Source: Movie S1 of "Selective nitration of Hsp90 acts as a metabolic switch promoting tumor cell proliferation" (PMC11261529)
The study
The authors work on NF2-related schwannomatosis, a tumour disorder caused by loss of the tumour suppressor merlin. They ask what the chaperone Hsp90 does in schwannoma cells and normal Schwann cells when it is nitrated on particular tyrosines, looking at growth, metabolism and where the nitrated forms are found.

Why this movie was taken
It is part of the basic description of the schwannoma cell culture that the authors later stain with antibodies. The cells are mouse Schwann cells from sciatic nerve in which Nf2 exon 2 was deleted, so they lack merlin; the paper refers to this movie when describing culture at high density. No drug or protein delivery is mentioned. It is a single greyscale transmitted-light view that looks like phase contrast (the method is not stated), with no fluorescent marker. A clock at bottom right gives hours and minutes, from 0h30m to 14h00m in the usable frames; the frame interval is not stated. Scale bar 100 µm.

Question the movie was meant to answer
How do merlin-null schwannoma cells behave and arrange themselves in the dish over several hours?

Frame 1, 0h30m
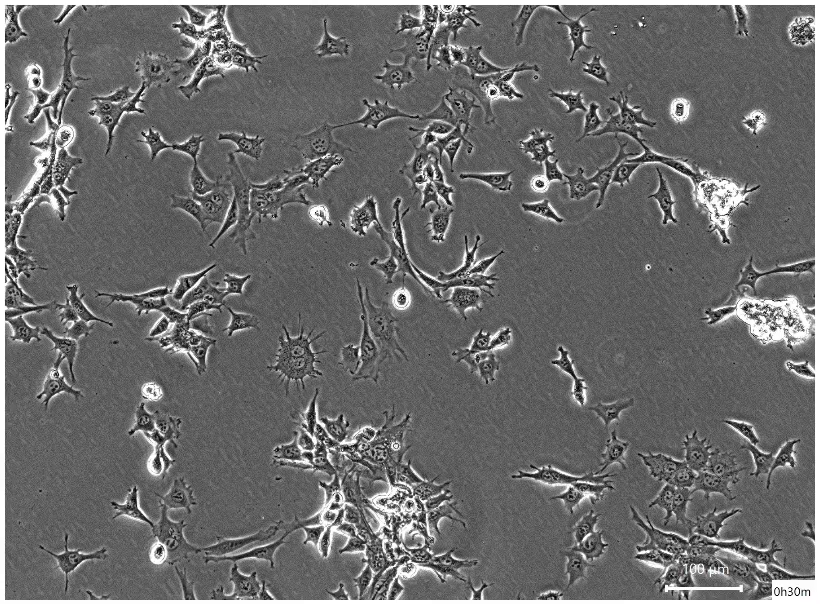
These are mouse Schwann cells that have lost merlin, the Nf2 product. In normal Schwann cells, merlin sits beneath the plasma membrane and couples adhesion receptors to cortical actin. From other work, it restrains Rac/PAK signalling and YAP/TAZ-driven growth when cells touch, and its loss weakens contact inhibition and promotes ruffling and spreading. With no drug or marker, the movie asks how these cells move, divide and organise by themselves.

At 0h30m the culture is well attached but far from confluent. The cells gather into islands and chains although open substrate lies between them, so either they adhere to one another or daughters have stayed close after division; one frame cannot separate these. Few have the long bipolar form typical of cultured Schwann cells; many are polygonal or stellate with short, spiky, probably actin-based processes. One broad, flat cell bristles with radial projections and seems to hold two nuclei, perhaps after failed cytokinesis. In several places cells pile into thick, phase-bright mounds, consistent with weak contact inhibition, though incomplete dissociation at plating or dead cells could contribute. Scattered bright, rounded cells are dividing, loosely attached or dying; one isolated cell with dark bars across its middle is probably in mitosis.

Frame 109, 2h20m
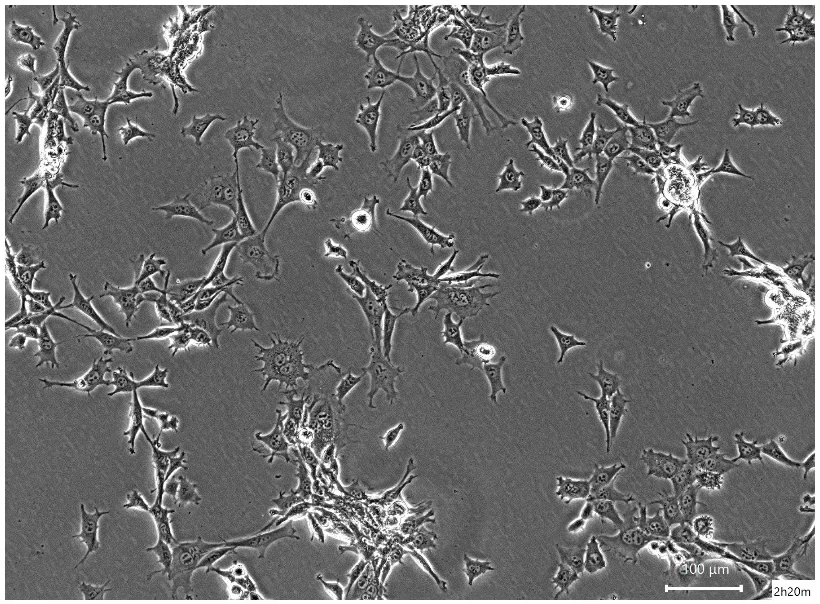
The merlin-null cells are actively dividing and migrating, and both processes build the islands. The isolated cell with dark bars was indeed in mitosis: two spread daughters lie in its place by 1h40 and then approach the neighbouring cluster. Nearby, one round cell splits by about 0h50, while an elongated neighbour rounds up, divides by 1h20, and has flattened daughters by 2h20. Mitotic rounding probably reflects cortical actomyosin tension and weakened adhesion to the dish, with integrin-based spreading resuming afterwards. Another cell rounded by 1h20 shows no division yet.

Cells also join existing groups: one retracts its processes and comes to rest against a mound, while separate groups along one flank link into a chain. The large mounds are not just debris: one compacts and shifts with its attached cells, while another loosens into spiky, elongated cells. Traction through cell–cell contacts probably drives this rearrangement. Without merlin-expressing controls, the movie cannot attribute it to merlin loss.

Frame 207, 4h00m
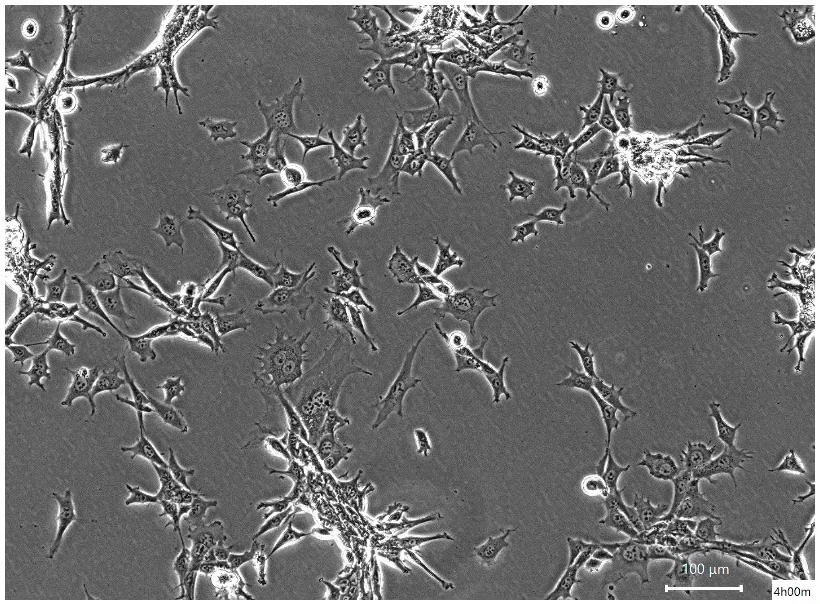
The merlin-null cells are pulling their islands into a network of strands, and its links both form and fail. Between two groups, a cell bridge appears by about 3h00 and is straight and taut by 4h00, while a trio of cells elongates and connects to the cluster below it. The largest mound draws out into a parallel bundle, suggesting actomyosin tension passed through cell–cell contacts. In contrast, a cell reaching from one mound toward the next almost meets it at 2h30, then pulls back. The mounds separate, leaving a pair of cells stranded, and the first rounds up and sprouts spindly cells on its free side.

Proliferation continues: one rounded cell splits by 2h30 and its daughters have spread by 3h20; others have newly rounded by 4h00. Rounding alone does not prove mitosis, though: one cell flattens by 2h30 and, apparently, rounds again by 4h00 undivided. The cell rounded since 1h20 remains compact, so stalled mitosis, poor attachment or death are possible.

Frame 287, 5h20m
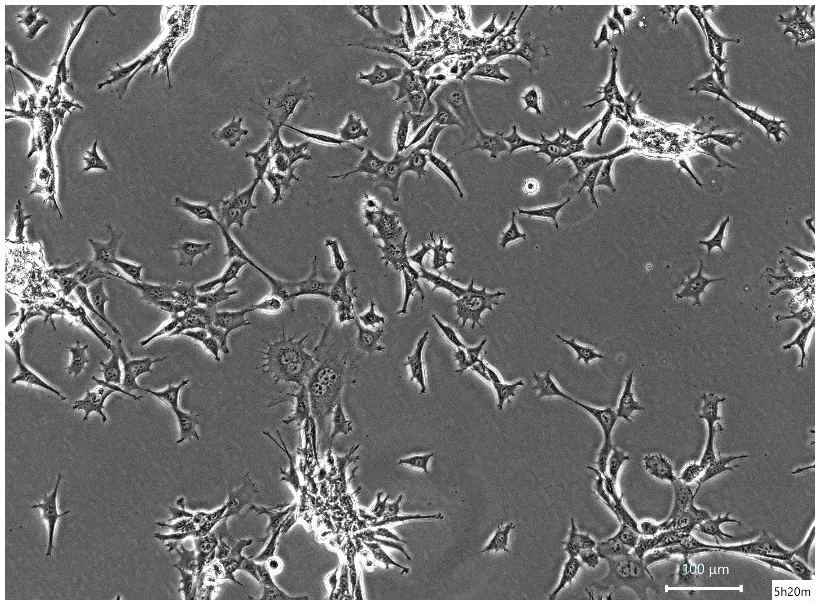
The merlin-null network is under tension, and this interval tests its links. The taut bridge between two groups, intact at 4h50, has parted by 5h00, and its free arm shortens toward one side by 5h20. A thin link elsewhere fails by 4h20, and its released chain gathers into the group below. Such retraction fits actomyosin contraction exceeding the strength of a cell–cell or substrate attachment. Meanwhile, a line of cells joins the central group to a mound, which compacts and smooths its edge. An isolated pair beyond this mound joins a neighbouring strand by 4h50, whereas the pair it left stranded stays apart from every group.

Several rounded cells prove mitotic: two adjacent ones become a row of four by about 4h40, then start spreading. Another divides by about 4h20, its daughters bulging irregularly, probably by membrane blebbing, before flattening into their group. Division therefore supplies new members to strands. However, one rounded cell flattens apparently undivided, and the broad two-nucleus cell draws in at about 4h50 and respreads within 20 minutes with both nuclei, so it contracts reversibly. The long-rounded cell opens by 4h30 into a spread part and a compact one, which makes death less likely. Another cell rounds by 4h50, its fate still open.

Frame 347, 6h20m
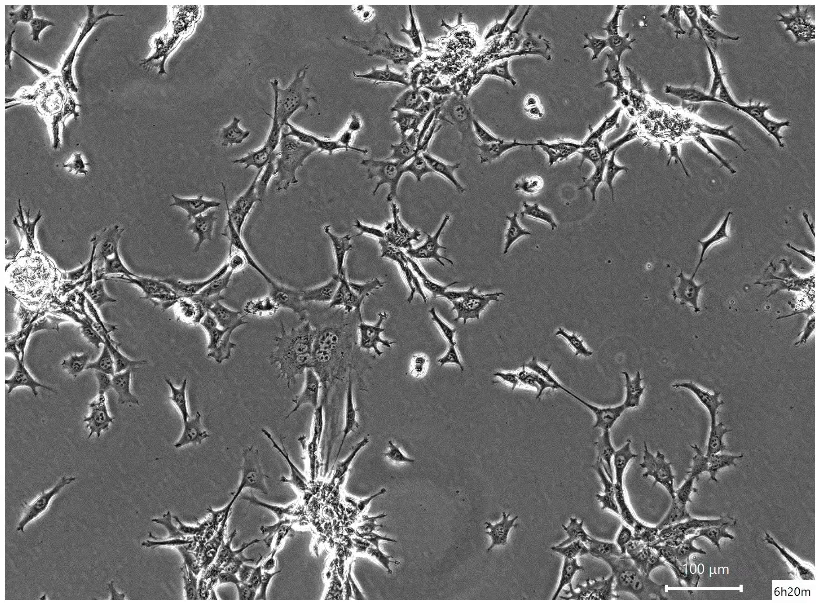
The merlin-null culture's tension now acts at two scales, shortening whole mounds and snapping links between groups. One mound draws in its long tail within about 10 minutes and ends as a compact star; a neighbouring mound smooths toward a ball, as expected if contraction and cell–cell adhesion outweigh spreading. A short chain meets the strand beside it by 5h40, holds until 6h10, then parts by 6h20, leaving cells on both sides. Another strand breaks earlier, between 5h40 and 5h50. These gaps open quickly, which fits stored tension released when an adhesion fails.

Proliferation is brisk. One isolated cell rounds by 5h50 and is two-lobed by 6h20, and an elongated cell rounds by 6h10 and shows dark bars at 6h20, probably chromosomes. In contrast, a small isolated cell rounds by about 6h00 and re-extends spikes undivided. Another rounded cell changes outline repeatedly without spreading, so delayed daughter spreading or blebbing death remain possible.

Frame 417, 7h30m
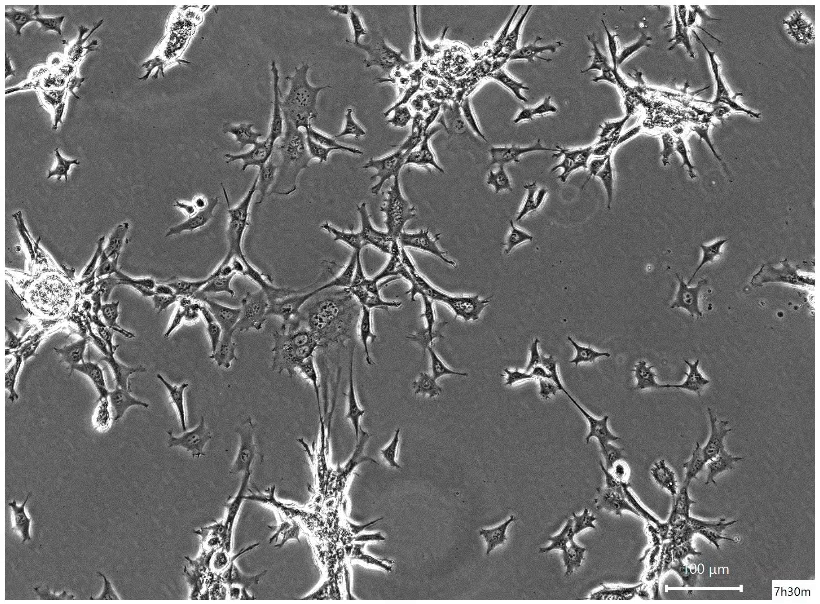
The merlin-null network is rewiring, gaining a central junction while contraction loosens links elsewhere. By about 7h00 the central cells have joined both the chain below the upper mound and the strand beside the broad flat cells, making one branched path. The row of cells between the two upper mounds trades contacts: a gap of roughly 15–20 µm lies in its middle at about 7h00, and the cell on one side stretches most of the way across it by 7h20 while its link back toward its own mound thins. The lower-right arch also breaks up: its fan of cells gathers into a narrower bundle and sheds a small group, while two tip cells apparently detach and stay linked to each other. Contacts therefore seem to be exchanged, probably as protrusions capture new neighbours while traction peels weaker attachments.

The rounded cell with dark bars separates into two at about 6h30, confirming mitosis, and its daughters spread close to neighbouring groups. The cell that kept changing outline becomes two bodies by 6h40 and two spread cells by 7h10, so it had divided with delayed spreading rather than died. Another cell rounds by 7h00 and is two-lobed by 7h30, consistent with cytokinesis. Two isolated cells, however, round for roughly half an hour and then respread undivided, so reversible contraction or a temporary loss of adhesion is more likely there.

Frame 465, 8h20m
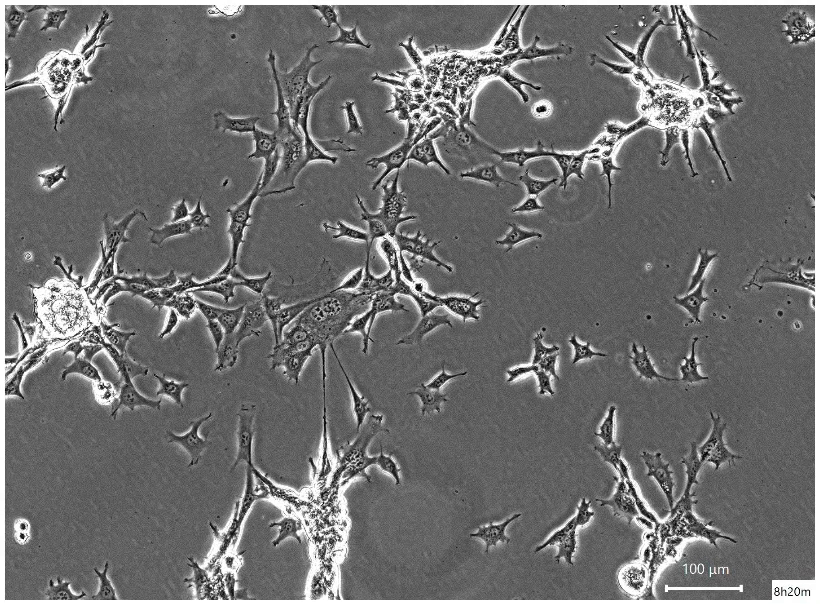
The merlin-null network keeps contracting, but a weakened connection can also be rebuilt. Cells between the two upper mounds close the gap in their row by about 7h50 and line up into an arc that still holds at 8h20, although its left end meets its mound only through thin, flat cells. Meanwhile the right-hand mound draws in from a star to a compact ball. The left mound rounds up too, as expected if cortical tension and cell–cell adhesion outweigh spreading.

Elsewhere the load breaks links. The long process tying a small cluster to the lower-right group parts between 7h40 and 7h50, and the cluster gathers itself in. An isolated pair loses its thin connection by 8h00, and one partner moves up against the left group. The fine strands below the broad flat cells dwindle to two, one straight and taut.

Division continues: an isolated cell rounds by 7h40 and is two-lobed by 8h20, probably in cytokinesis, while an earlier rounded doublet spreads into two small, probably daughter, cells. Another cell rounds by 8h00, its fate still open.

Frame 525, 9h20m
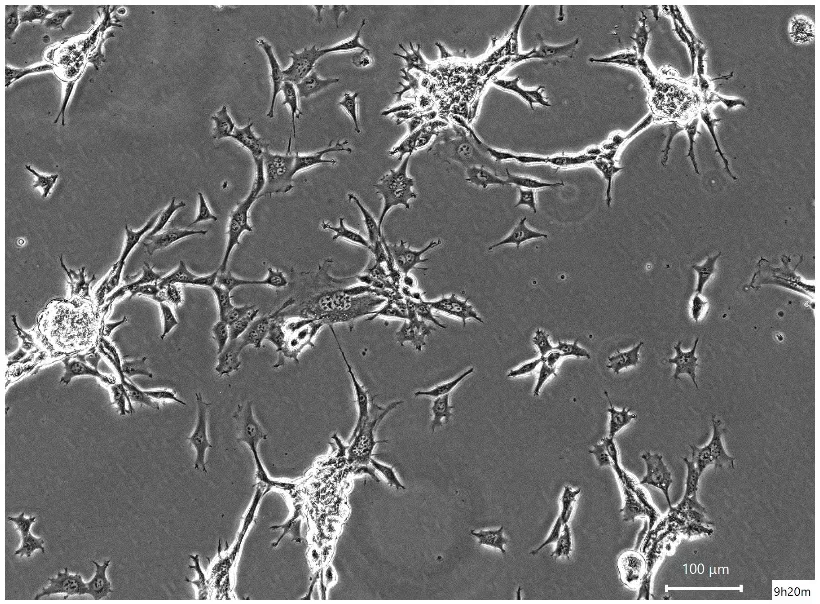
The merlin-null network is concentrating tension into fewer, straighter links while division continues inside its groups. The rebuilt arc between the upper mounds changes from a ragged row of cells into a smooth cable by about 9h00–9h10, which fits cells aligning and elongating under load. Elsewhere, one of the two fine strands below the broad flat cells disappears between 8h40 and 8h50. The flat group at the upper left pulls apart from about 8h50, leaving only thin threads between its halves, probably retraction fibres or stretched processes.

The spiky two-nucleus cell, flat since the start, draws in its outline from about 8h30 and is no longer spread by 9h00. A single-nucleus neighbour pressed against it, which had run up from the lower mound, rounds by 8h50, and two compact bodies lie there by 9h10, probably its daughters dividing in contact with other cells. The two nuclei of the flat cell can no longer be made out, so it may be rounding for mitosis too. The isolated two-lobed cell has become two spread daughters by 9h00, confirming cytokinesis. Two other rounded cells, beside the left and upper mounds, flatten into those groups with no clear division. A single cell also joins the small star-shaped cluster.

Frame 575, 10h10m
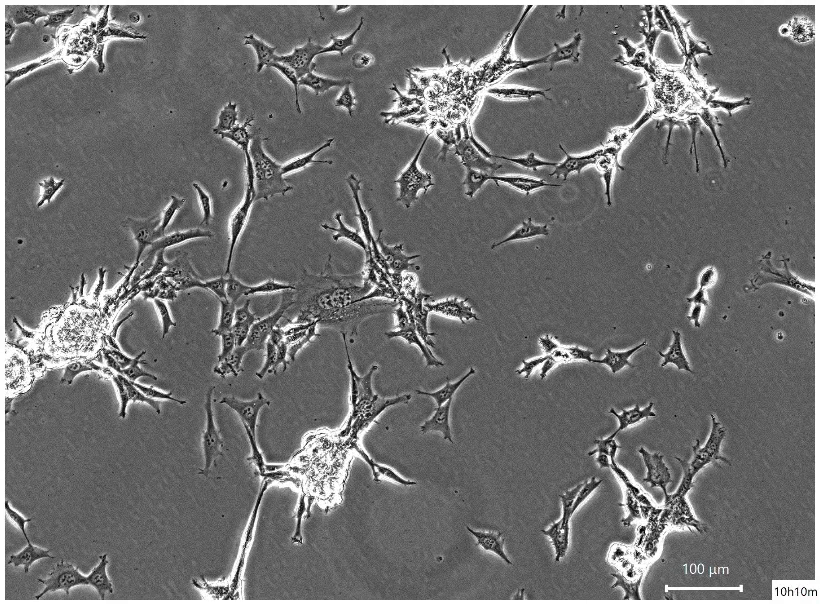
The merlin-null network is reversing some of its order: contraction still cuts links, while the arc between the upper mounds loosens. By about 9h50 this smooth cable has become a string of separate spindly cells, so its tension has probably eased through lengthening or cell slippage. Between 9h20 and 9h30 the upper mound loses its path to the central group, and the threads between the halves of the flat upper-left group disappear. The lower mound draws in its tail within about 10 minutes, then rounds up, as earlier mounds did. A cell at its flank meanwhile broadens its free end, probably a Rac-driven lamellipodium probing for new contacts.

Where the two-nucleus cell and its rounded neighbour lay, four compact bodies are visible by 9h30, and at least four spiky cells spread there by 10h00. No two-nucleus cell reappears among them, so the binucleate cell has probably divided as well as its neighbour, although crowding hides which body came from which. The larger flat cell beside them, with its big lobed or double nucleus, stays spread. In the isolated pair, the lower cell probably divides by about 9h50, and its neighbour rounds by 10h10. The small star-shaped cluster also gains a link to a nearby cell.

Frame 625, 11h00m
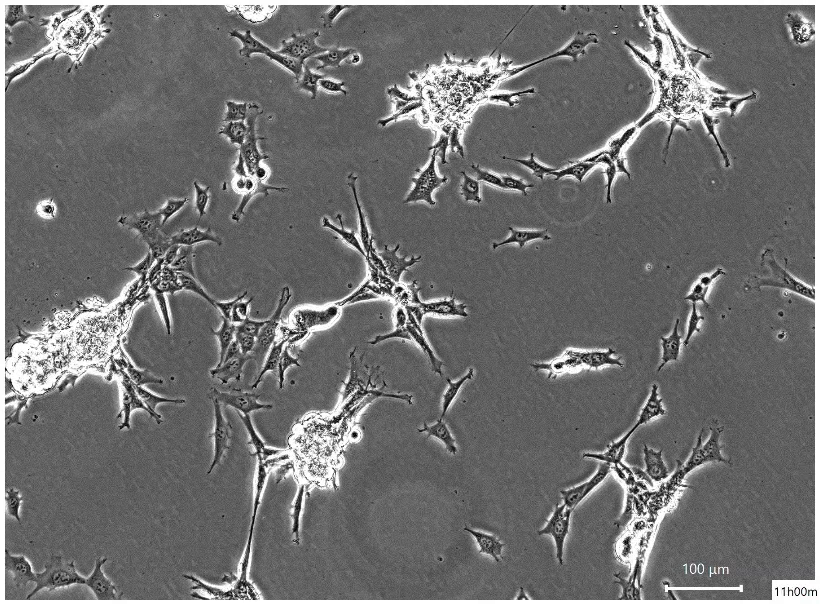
The merlin-null network loses a central anchor as the larger broad flat cell, with its big lobed or double nucleus, narrows by 10h20 and becomes a thick, phase-bright body by 10h30. This is the neighbour of the two-nucleus cell, not that cell itself. It stays tethered on both sides, so cortical contraction probably overcame its substrate adhesions but not its cell–cell contacts; mitotic rounding is possible, but no division shows. As it draws in, the last fine strand from the lower mound retracts. A process from the upper chain also lets go by 10h20 and recoils into its own group, where rounded bodies appear by 10h50, perhaps dividing cells.

Other islands coalesce. The two left-hand mounds fuse into one mass, the star-shaped cluster pulls its linked neighbour into a compact clump by 10h40, and a nearby pair joins the lower-right group. The arc between the upper mounds, already loosened, breaks in steps: its upper strand parts by 10h20 and the other lets go of the left mound by 10h50, stranding a few cells. A spindly cell beside the lower mound rounds by 10h40, and an isolated cell on the left by 10h50; both fates remain open.

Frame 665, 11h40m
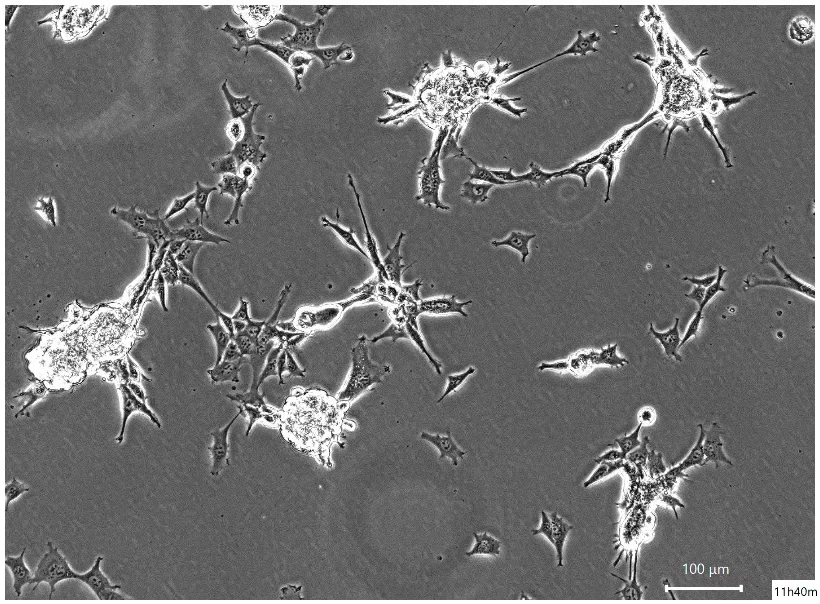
The merlin-null network swaps links again: a long cable fails while the broken arc between the upper mounds re-forms. Between 11h10 and 11h20, the cable running from beside the lower mound to a group below disappears, and the spindly cell under the mound is drawn in. The mound then rounds up, while its left-hand cells reach toward the central flat group; shortening this fast fits release of stored actomyosin tension. The lower-right group similarly loses a cell from one arm by 11h30. In the arc, stranded cells line up again and nearly meet the left mound's extension by 11h40, probably by protrusion and re-adhesion.

The isolated left cell respreads by 11h40, without clear division. A tip cell of the lower-right group rounds by about 11h10 and stays tethered. In the isolated chain on the right, the rounded cell gives way to extra spread cells, probably daughters. The formerly broad cell remains compact and undivided after over an hour, making simple contraction or a mitotic delay more plausible than normal division.

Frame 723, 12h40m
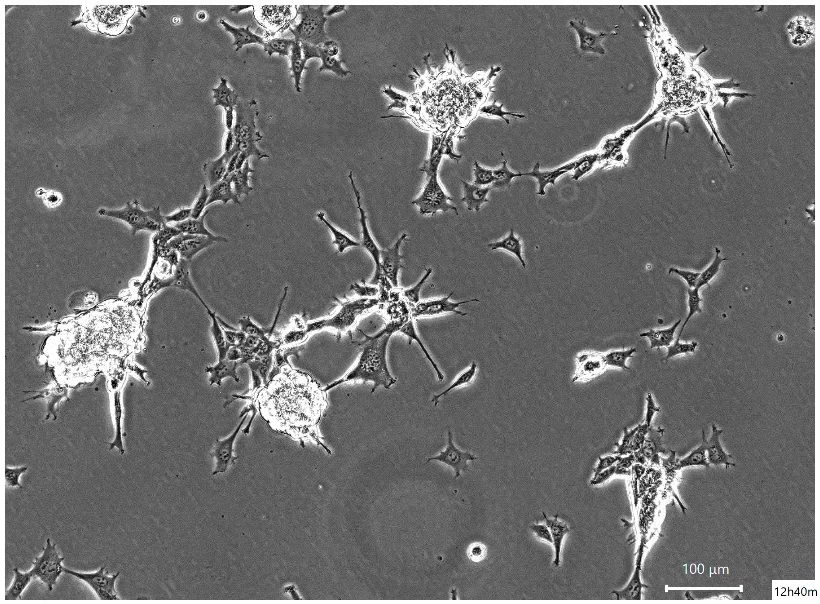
The merlin-null network is tightening its central loop, and divisions supply cells to it. The formerly broad cell with the large nucleus resolves into several rounded bodies by 11h50, about 80 minutes after it contracted, and a continuous strand of spread cells replaces it by 12h40, joining the flat group to the star-shaped centre. A delayed division now looks more likely than simple contraction, although neighbours crowd it. The lower mound is drawn up against the flat group, while its broad-ended flank cell reaches the centre but keeps a taut tether to the mound.

The upper mound loses its long process by 11h50, stranding the tip cell, and the left mound's splayed cells gather into one spike by 12h00. The arc's narrow gap fails to close and widens slightly, its upper side reaching about 15 µm by 12h40, as cells bunch nearer the right mound; traction toward that mound probably competes with protrusion across the gap.

The tethered round cell on the lower-right group becomes two-lobed by 12h00, then spreads, probably after dividing. A lone cell rounded since 11h50 remains unresolved. The isolated left cell rounds again beside a small body, so division, blebbing or death is possible.

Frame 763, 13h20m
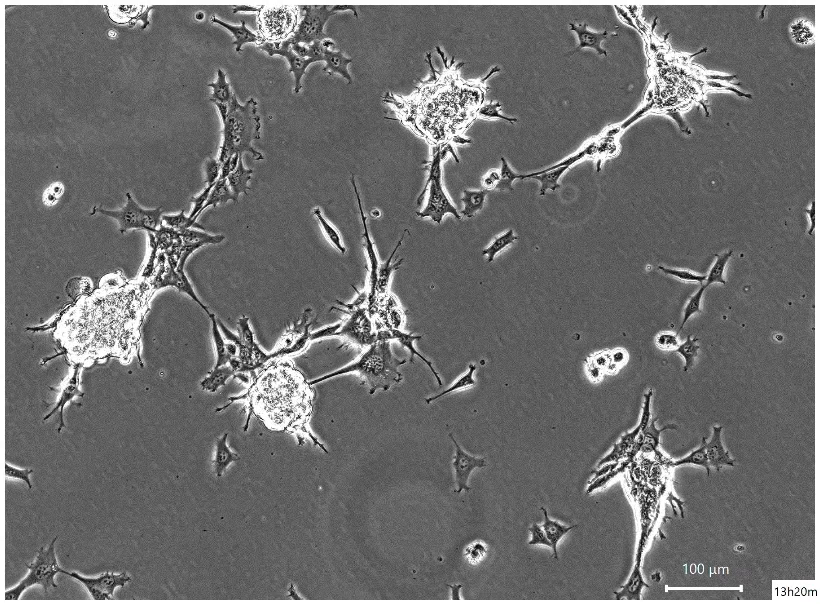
The merlin-null network is shortening its free processes while its main cables hold. The left mound withdraws its long spike mostly between 12h50 and 13h00, then absorbs the stump and smooths its edge by 13h10. This speed suggests that substrate adhesion at the tip gave way under actomyosin tension. The star-shaped centre also loses its right-hand arm and packs rounded cells on that side, but keeps its strand and taut tether to the lower mound. Contraction also sheds members: the spindly cell beside that mound is isolated by 13h00, and a cell above the centre becomes a free, bipolar spindle by 13h20.

The isolated left cell holds two dark bodies by 13h20, now favouring mitosis over death. A rounded cell in the arc looks similarly two-bodied, probably dividing within the chain, whose gap narrows until cell tips on its two sides nearly touch from about 13h10. The lone cell below becomes two-lobed by 12h50 but stays irregular without spreading, so division with blebbing or death remains possible. In the right-hand chain, one cell newly rounds.

